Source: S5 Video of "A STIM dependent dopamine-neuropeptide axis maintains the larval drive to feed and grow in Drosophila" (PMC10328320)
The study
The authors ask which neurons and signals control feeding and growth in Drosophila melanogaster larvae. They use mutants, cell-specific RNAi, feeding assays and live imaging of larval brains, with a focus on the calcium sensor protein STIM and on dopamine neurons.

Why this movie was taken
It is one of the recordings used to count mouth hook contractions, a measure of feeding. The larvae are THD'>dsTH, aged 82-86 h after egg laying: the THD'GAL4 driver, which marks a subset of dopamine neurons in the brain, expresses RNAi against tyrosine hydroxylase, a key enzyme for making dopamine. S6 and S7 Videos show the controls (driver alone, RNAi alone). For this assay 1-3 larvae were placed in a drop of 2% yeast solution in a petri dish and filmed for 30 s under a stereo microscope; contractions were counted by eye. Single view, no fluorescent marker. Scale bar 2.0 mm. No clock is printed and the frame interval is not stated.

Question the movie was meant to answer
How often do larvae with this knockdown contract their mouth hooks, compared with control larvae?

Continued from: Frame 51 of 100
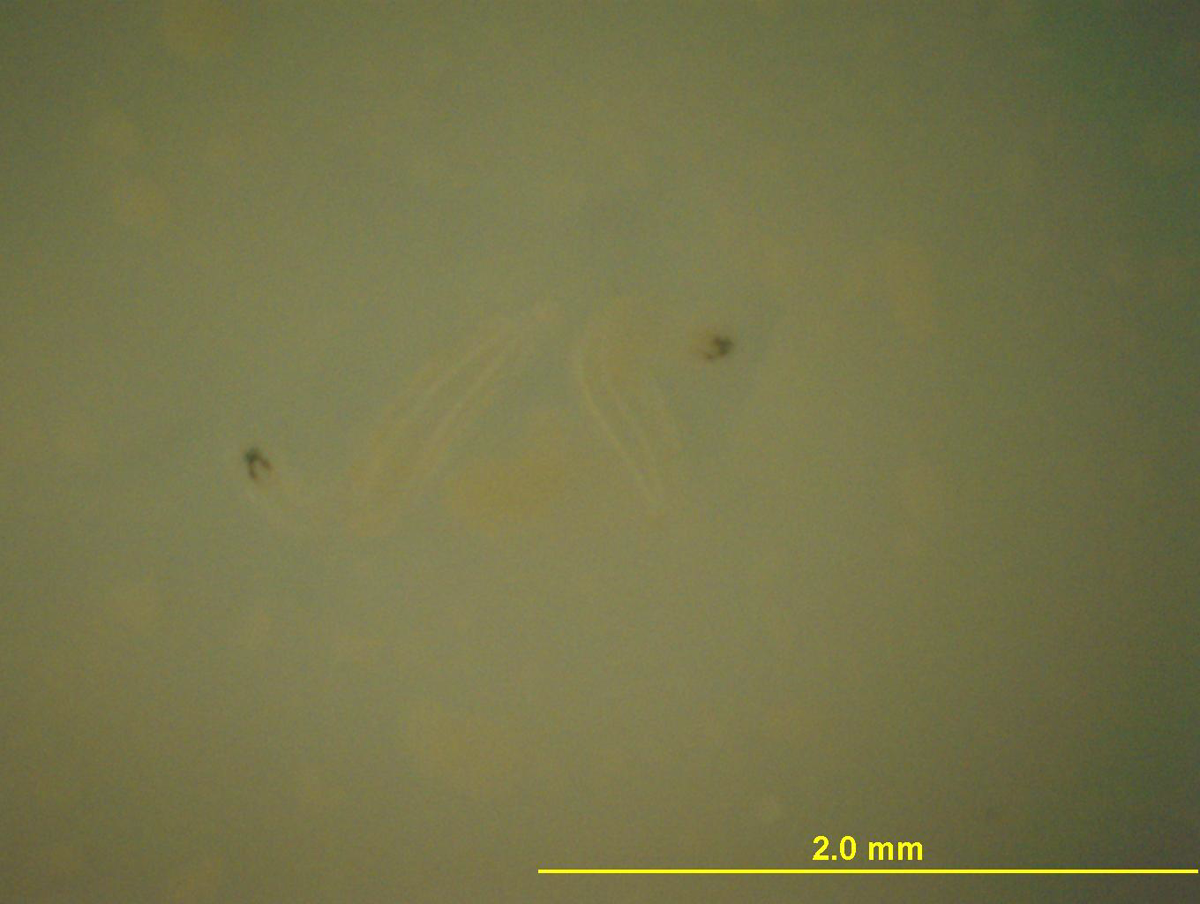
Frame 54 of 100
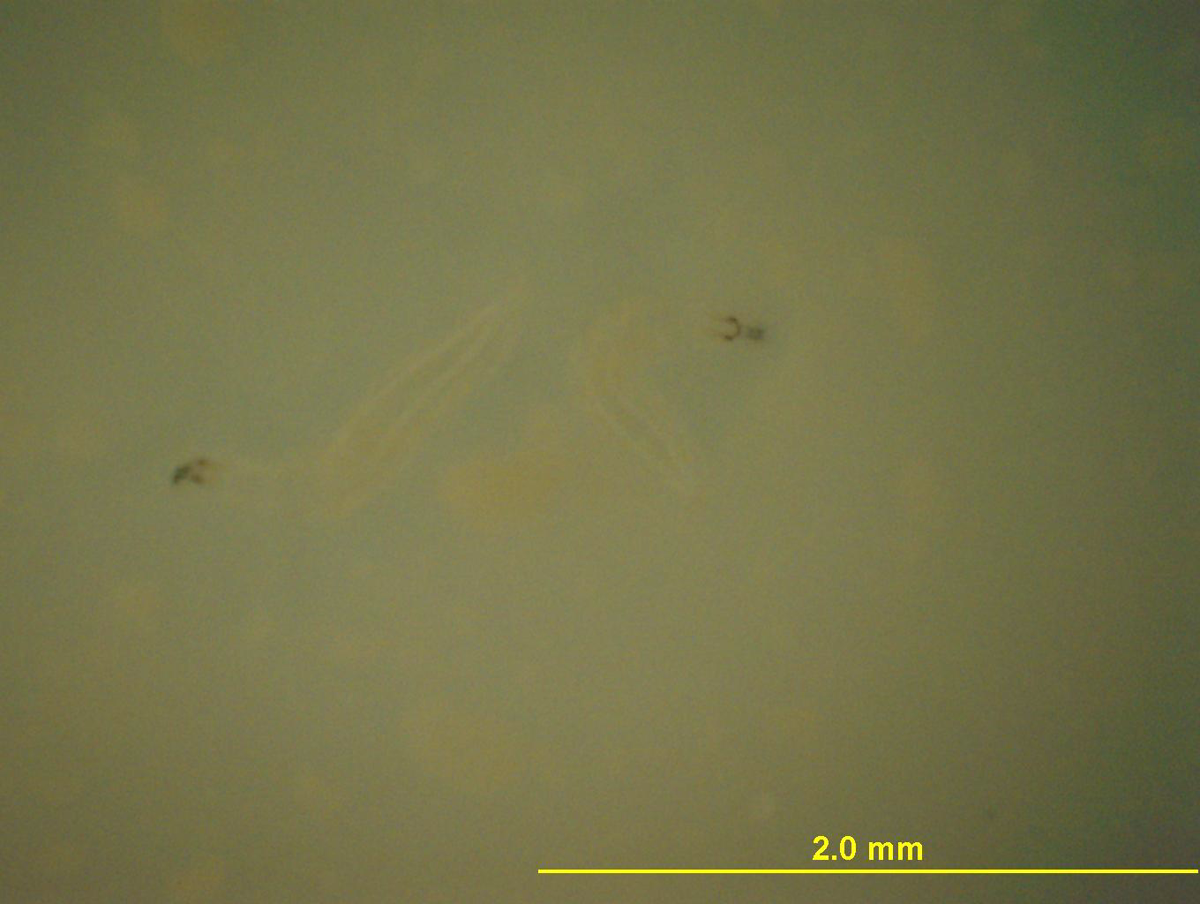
The feeding circuit is cycling in both knockdown larvae, and the neighbour gives the clearest stroke so far. Its compact skeleton is long at frame 52, compact at 53 and long again at 54, while its head holds nearly still after advancing about 0.09 mm by frame 52. The rear arc stays visible as the front piece disappears and returns, which favours hooks flexing at their joint over a pitching head. I would count one retraction. If 100 frames span 30 s, the cycle takes about 0.6 s, but alternation on successive frames is at the sampling limit, so the true rhythm could be faster.

The first larva unbends: its skeleton lengthens at frame 52, probably protracting, then shortens modestly as the head turns roughly 80 degrees into line with the trunk. The head moves outward first, and the tail follows by about 0.1 mm, mainly after frame 53. Body-wall muscles are therefore shifting the whole animal, perhaps toward fresh yeast, alongside mouthpart movement.

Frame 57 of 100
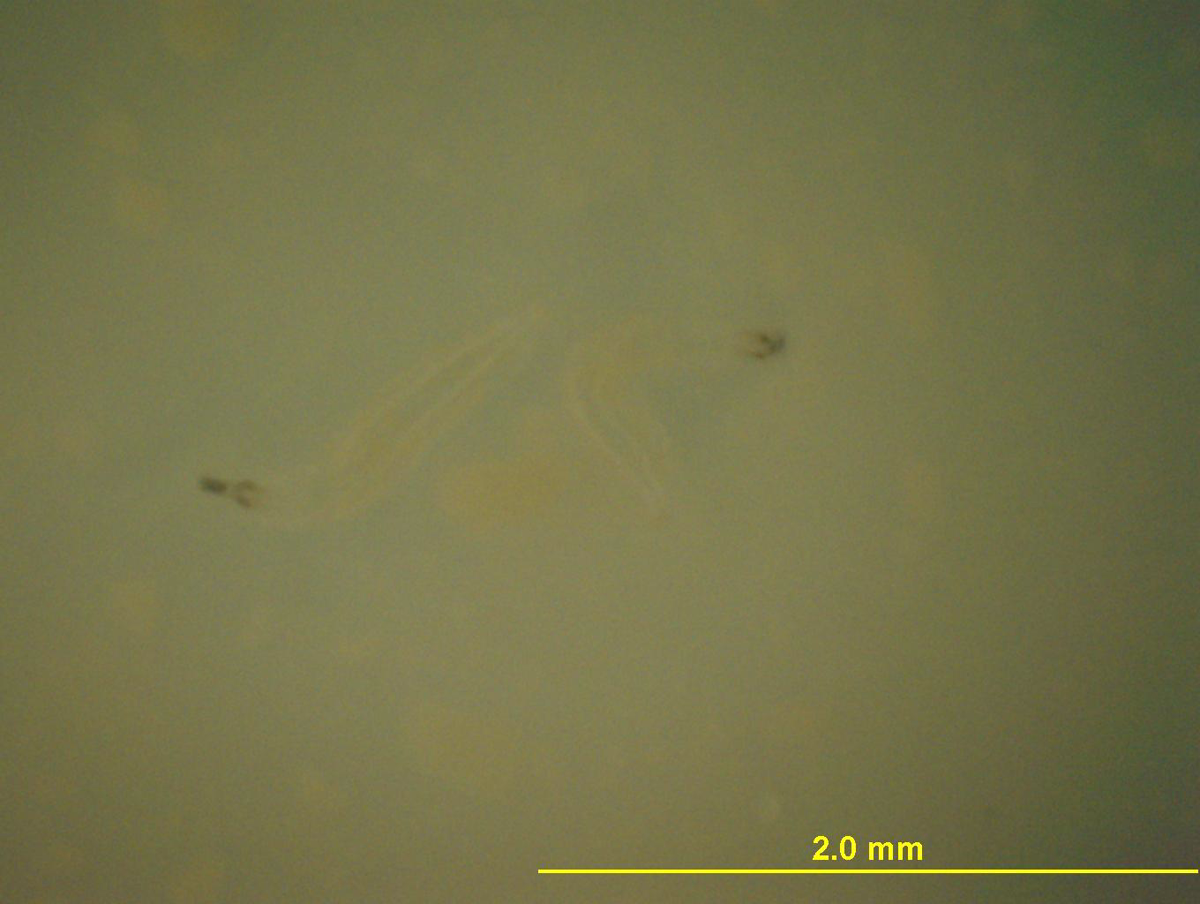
Both knockdown larvae are moving their mouthparts, though only half-strokes are visible. In the neighbour, the gap between front piece and rear fork closes step by step from frame 54, until the front piece lies against the fork at frame 57. From frame 55 the hook end holds nearly still while the fork creeps up to it, after the head has advanced about 0.08 mm. That favours slow hook flexion, perhaps with the hooks gripping the substrate as the head is drawn over them, rather than whole-head withdrawal. The next protraction is not yet visible, and a nod remains possible. Its tail swings about 0.1 mm away from the head, so trunk muscles are probably opening the body while the front segments reach.

The first larva's skeleton lengthens from about 0.14 to 0.18 mm by frame 55 as the head swings roughly 35 degrees, so protraction and levelling of the head cannot be separated. The skeleton then moves back about 0.07 mm without shortening. Muscles are therefore retracting the whole head, which should not count as a mouth hook contraction.

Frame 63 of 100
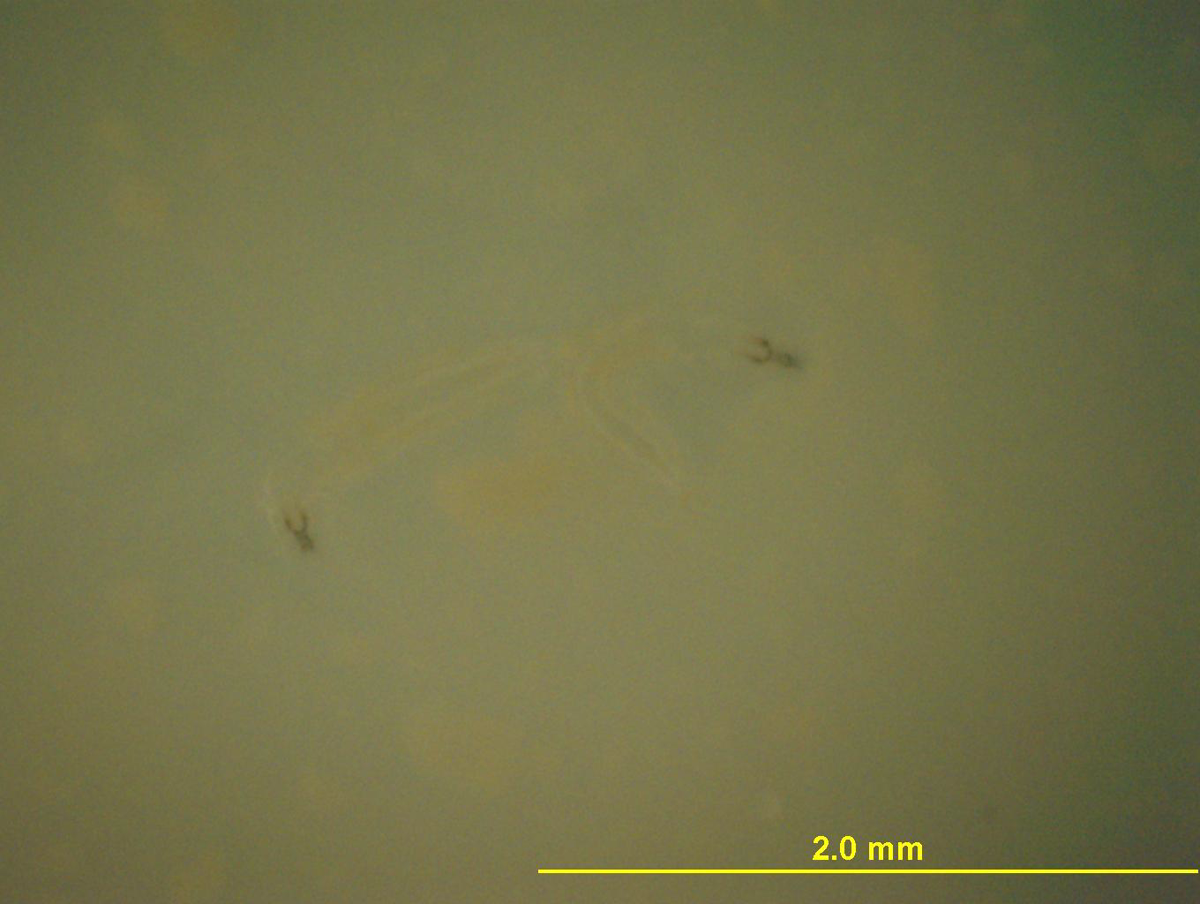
Both larvae combine feeding-type mouthpart movement with head steering, and the neighbour closes the half-stroke left open at frame 57. Its skeleton stays compact through frame 60, then the front piece separates from the rear fork at 61-62 and the whole reaches about 0.17 mm by 63. Protraction fits this, though the head also advances about 0.09 mm after drawing back slightly, so levelling could contribute. If 100 frames span 30 s, the compact phase lasts about 1 s, longer than the 0.6 s cycle seen before. The skeleton stays compact in every frame of that phase, so its hooks probably paused retracted.

The first larva draws its head back through frame 60 while the gap between its hooks and fork closes, shortening the skeleton from about 0.18 to 0.14 mm: a probable retraction, or a nod. Its head then swings about 110 degrees by frame 63 as its front segments bend sharply, while the trunk behind stays fairly straight. Inner body-wall muscles probably contract most there. The skeleton stays fairly short, so no complete stroke accompanies this fast sweep.

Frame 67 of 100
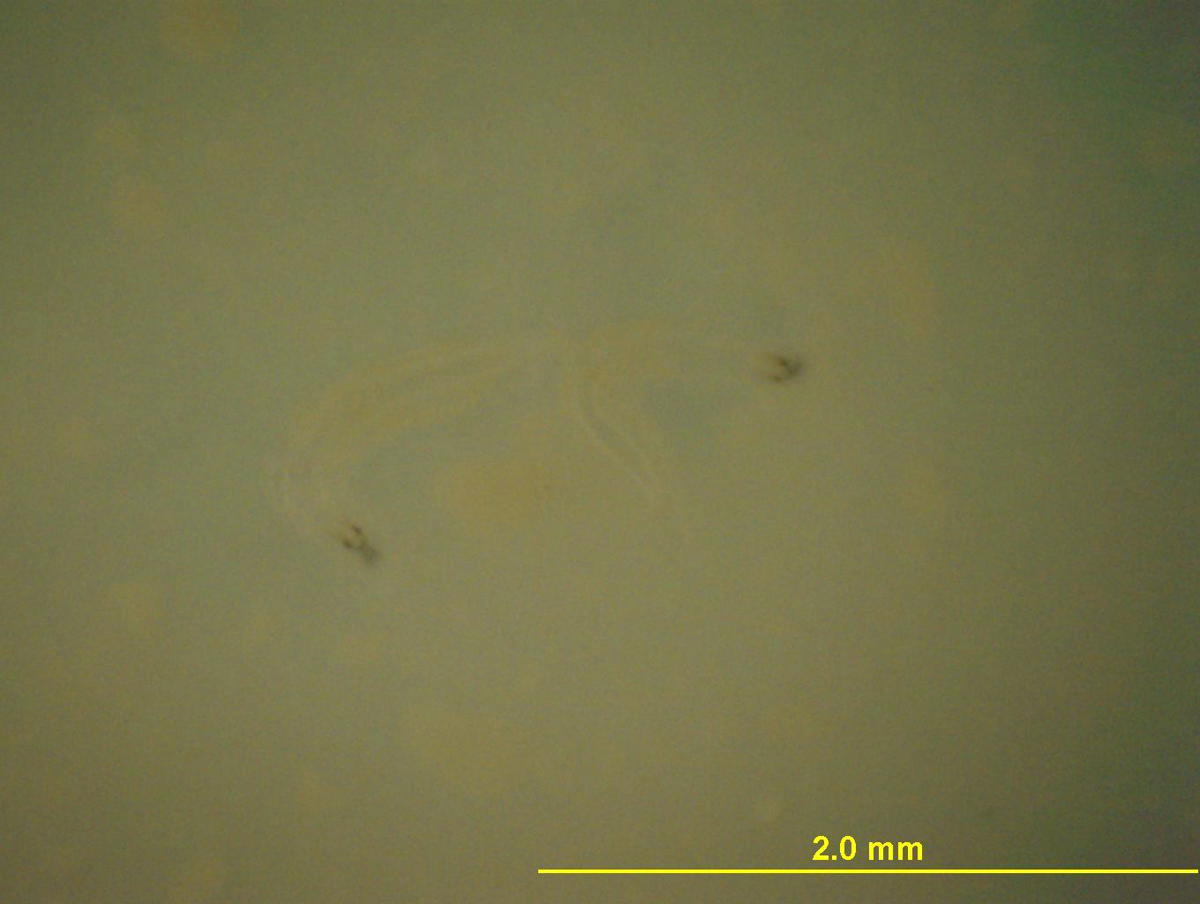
The feeding apparatus of both knockdown larvae is moving, but neither completes a clear stroke. The neighbour's skeleton shortens steadily over the whole interval, from roughly 0.17 mm at its start to 0.12 mm at frame 67, as its front piece sinks back against the fork. Its rear fork ends about 0.06 mm farther forward while the hook end finishes close to where it began. That fits hooks flexing slowly as the head reaches forward, perhaps gripping the substrate, though a nod could foreshorten it too. The next protraction is not yet visible, so I count a half-stroke. Its tail also shifts slightly away from the head, so the trunk is still adjusting.

The first larva carries its sweep on more slowly: its head turns about 30 degrees further by frame 65, partly swings back, and ends about 0.17 mm farther along beneath the trunk, which now arches over it. Inner body-wall muscles probably hold that bend while the front segments reach. Its skeleton lengthens modestly by frames 65-66, then shortens slightly, as hook protraction or head levelling would produce.

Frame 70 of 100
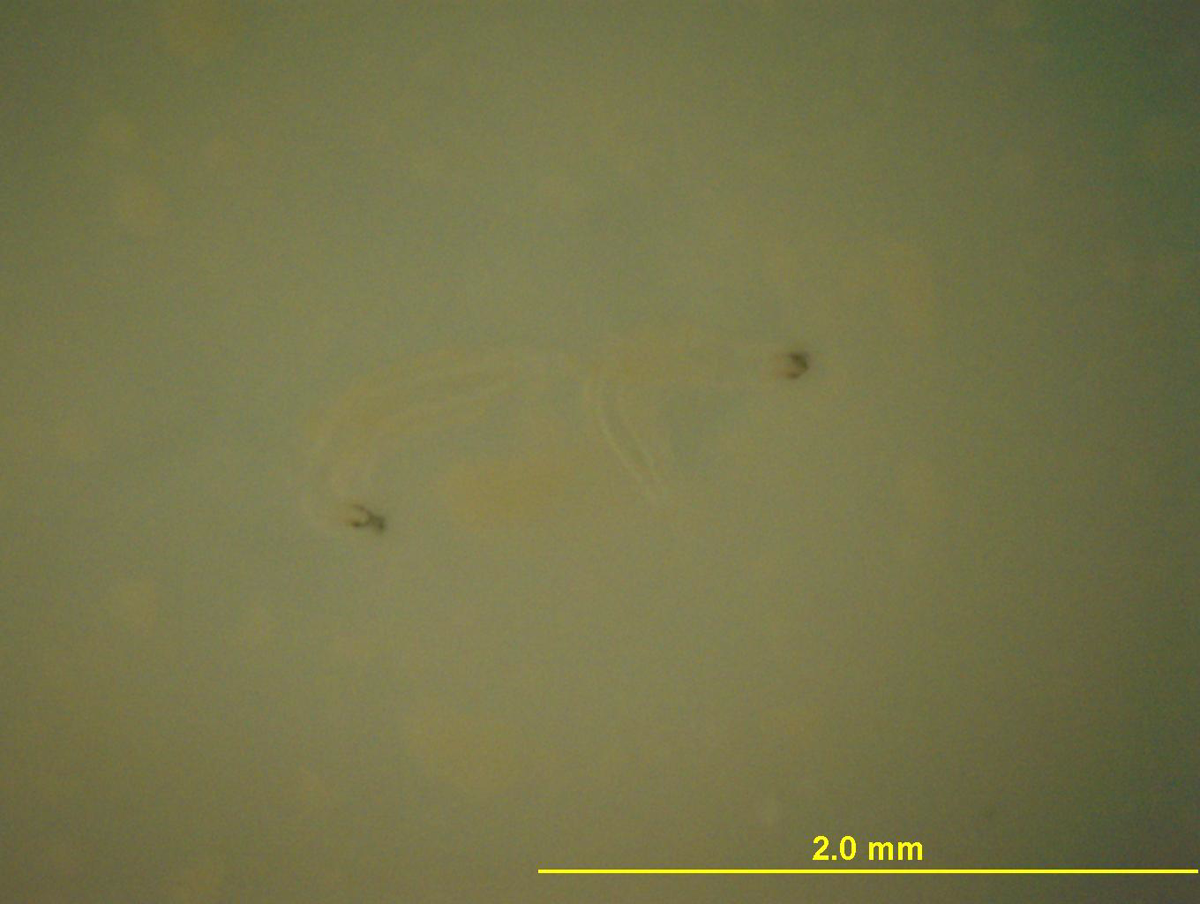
The first larva pulls its front end back and tightens its bend, with a probable hook retraction early on. Its skeleton shortens from about 0.18 to 0.14 mm between frames 67 and 68 as the front piece closes on the rear fork. The head then turns roughly 30 degrees and draws in, for about 0.08 mm in total, while the outer curve behind it moves inward by about 0.1 mm. Longitudinal muscles are probably shortening the front segments. The fork and stem look distinct again by frame 70, but the skeleton hardly lengthens, so protraction is not established and a nod could explain the shortening.

The neighbour's half-stroke stays open: its skeleton remains compact, about 0.10-0.12 mm, as the head creeps forward about 0.04 mm. If 100 frames span 30 s, this lasts about 0.9 s. The hooks may be held flexed, the head may be pitched down, or strokes were missed. Its tracheae shift headward at the bend while the tail tip stays put, so trunk muscles are still active.

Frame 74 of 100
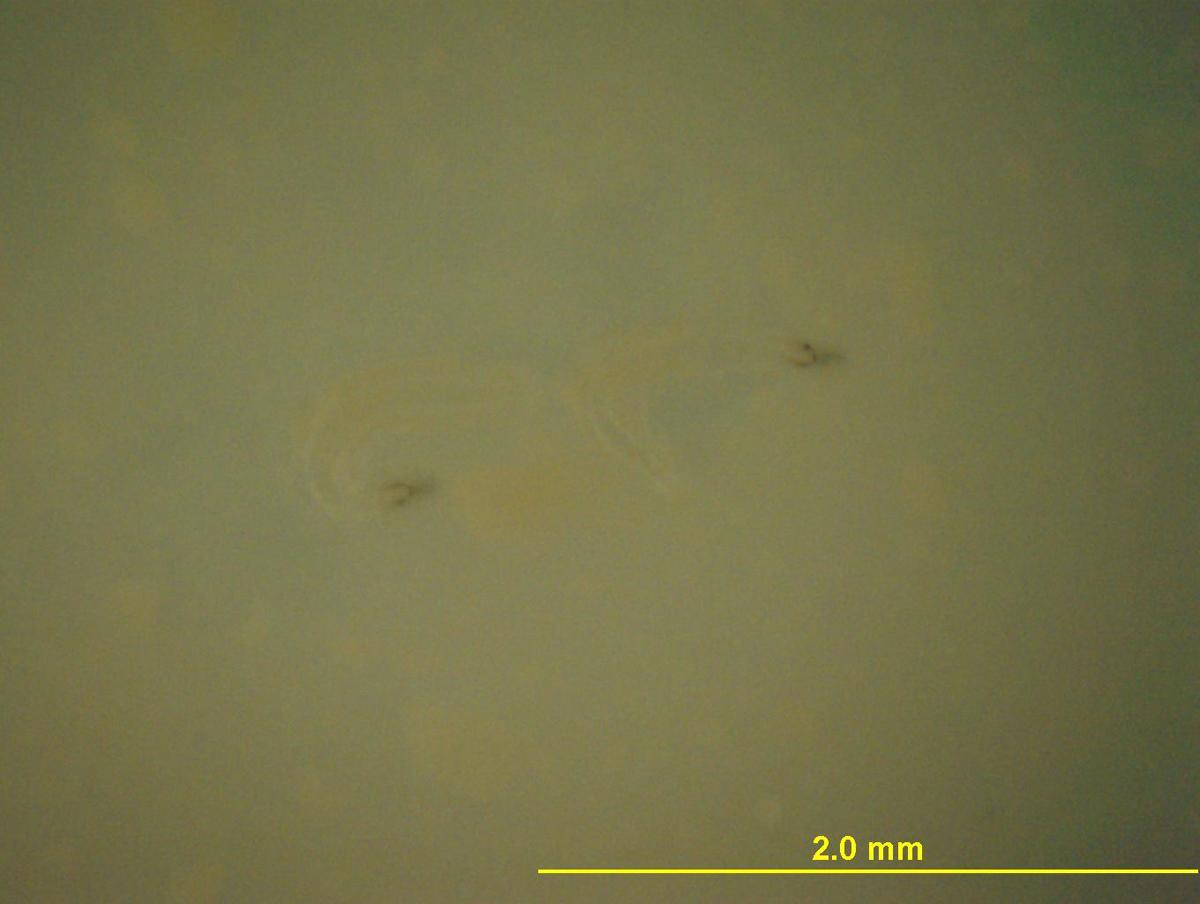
The neighbour completes the half-stroke left open at frame 67, so its feeding circuit has resumed protraction rather than stalled. Its skeleton lengthens from about 0.11 to 0.16-0.18 mm, partly at frame 71 and fully by 72, as the front piece separates from the rear fork while the fork stays nearly still. That favours muscles swinging the hooks out at their joint over the whole head advancing. I would count one retraction, though a nod is not excluded. If 100 frames span 30 s, the stroke took about 1.5 s, slower than the 0.6 s cycles, unless faster strokes were missed. No new retraction follows by frame 74, only a small head advance.

The first larva also lengthens its skeleton, from about 0.13 to 0.16 mm by frame 72, probably protracting after its earlier retraction. Its head turns roughly 40-50 degrees, swings partly back, and advances about 0.13 mm beneath the arched trunk. Levelling of the head could therefore contribute, and body-wall muscles are again extending its reach.

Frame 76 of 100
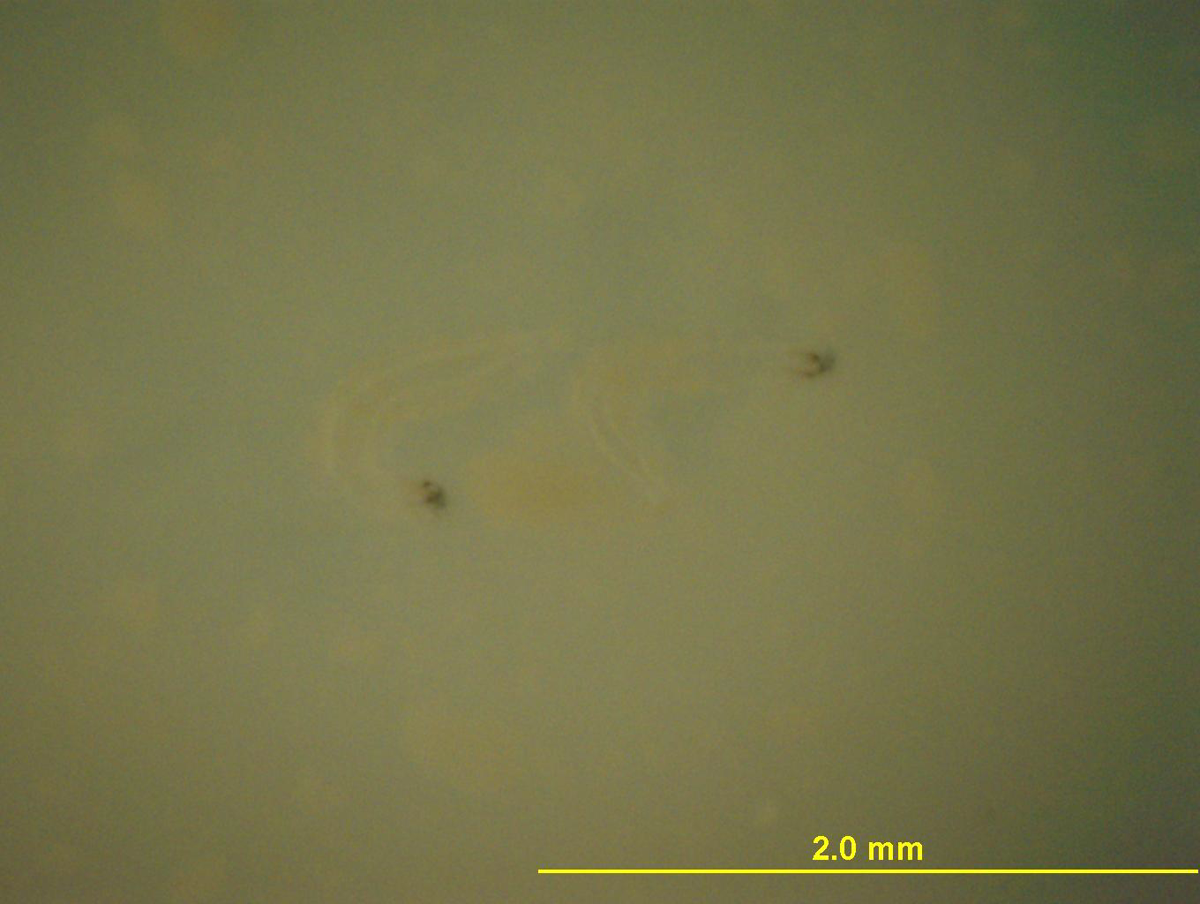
Both knockdown larvae make a probable retraction half-stroke, so the motor circuit resumes rhythmic output after the pause with hooks extended. In the first larva, the skeleton shortens steadily from about 0.17 mm to 0.09 mm, as the rear fork moves forward by about 0.1 mm while the hook end advances only slightly. Flexed hooks held against the food or dish could let the head be drawn over them, but a downward pitch of the head would look similar. Its trunk also shifts toward the head at the outer bend, so body-wall muscles are probably bringing the body along with the reach.

The neighbour's skeleton is still long at frame 75, then shortens to roughly 0.12 mm by frame 76. Its front piece closes on the fork, with little head movement, which favours hook flexion. The shortening starts earlier in the first larva, as expected if each animal runs its own rhythm. Neither has protracted again yet, so neither cycle is complete.

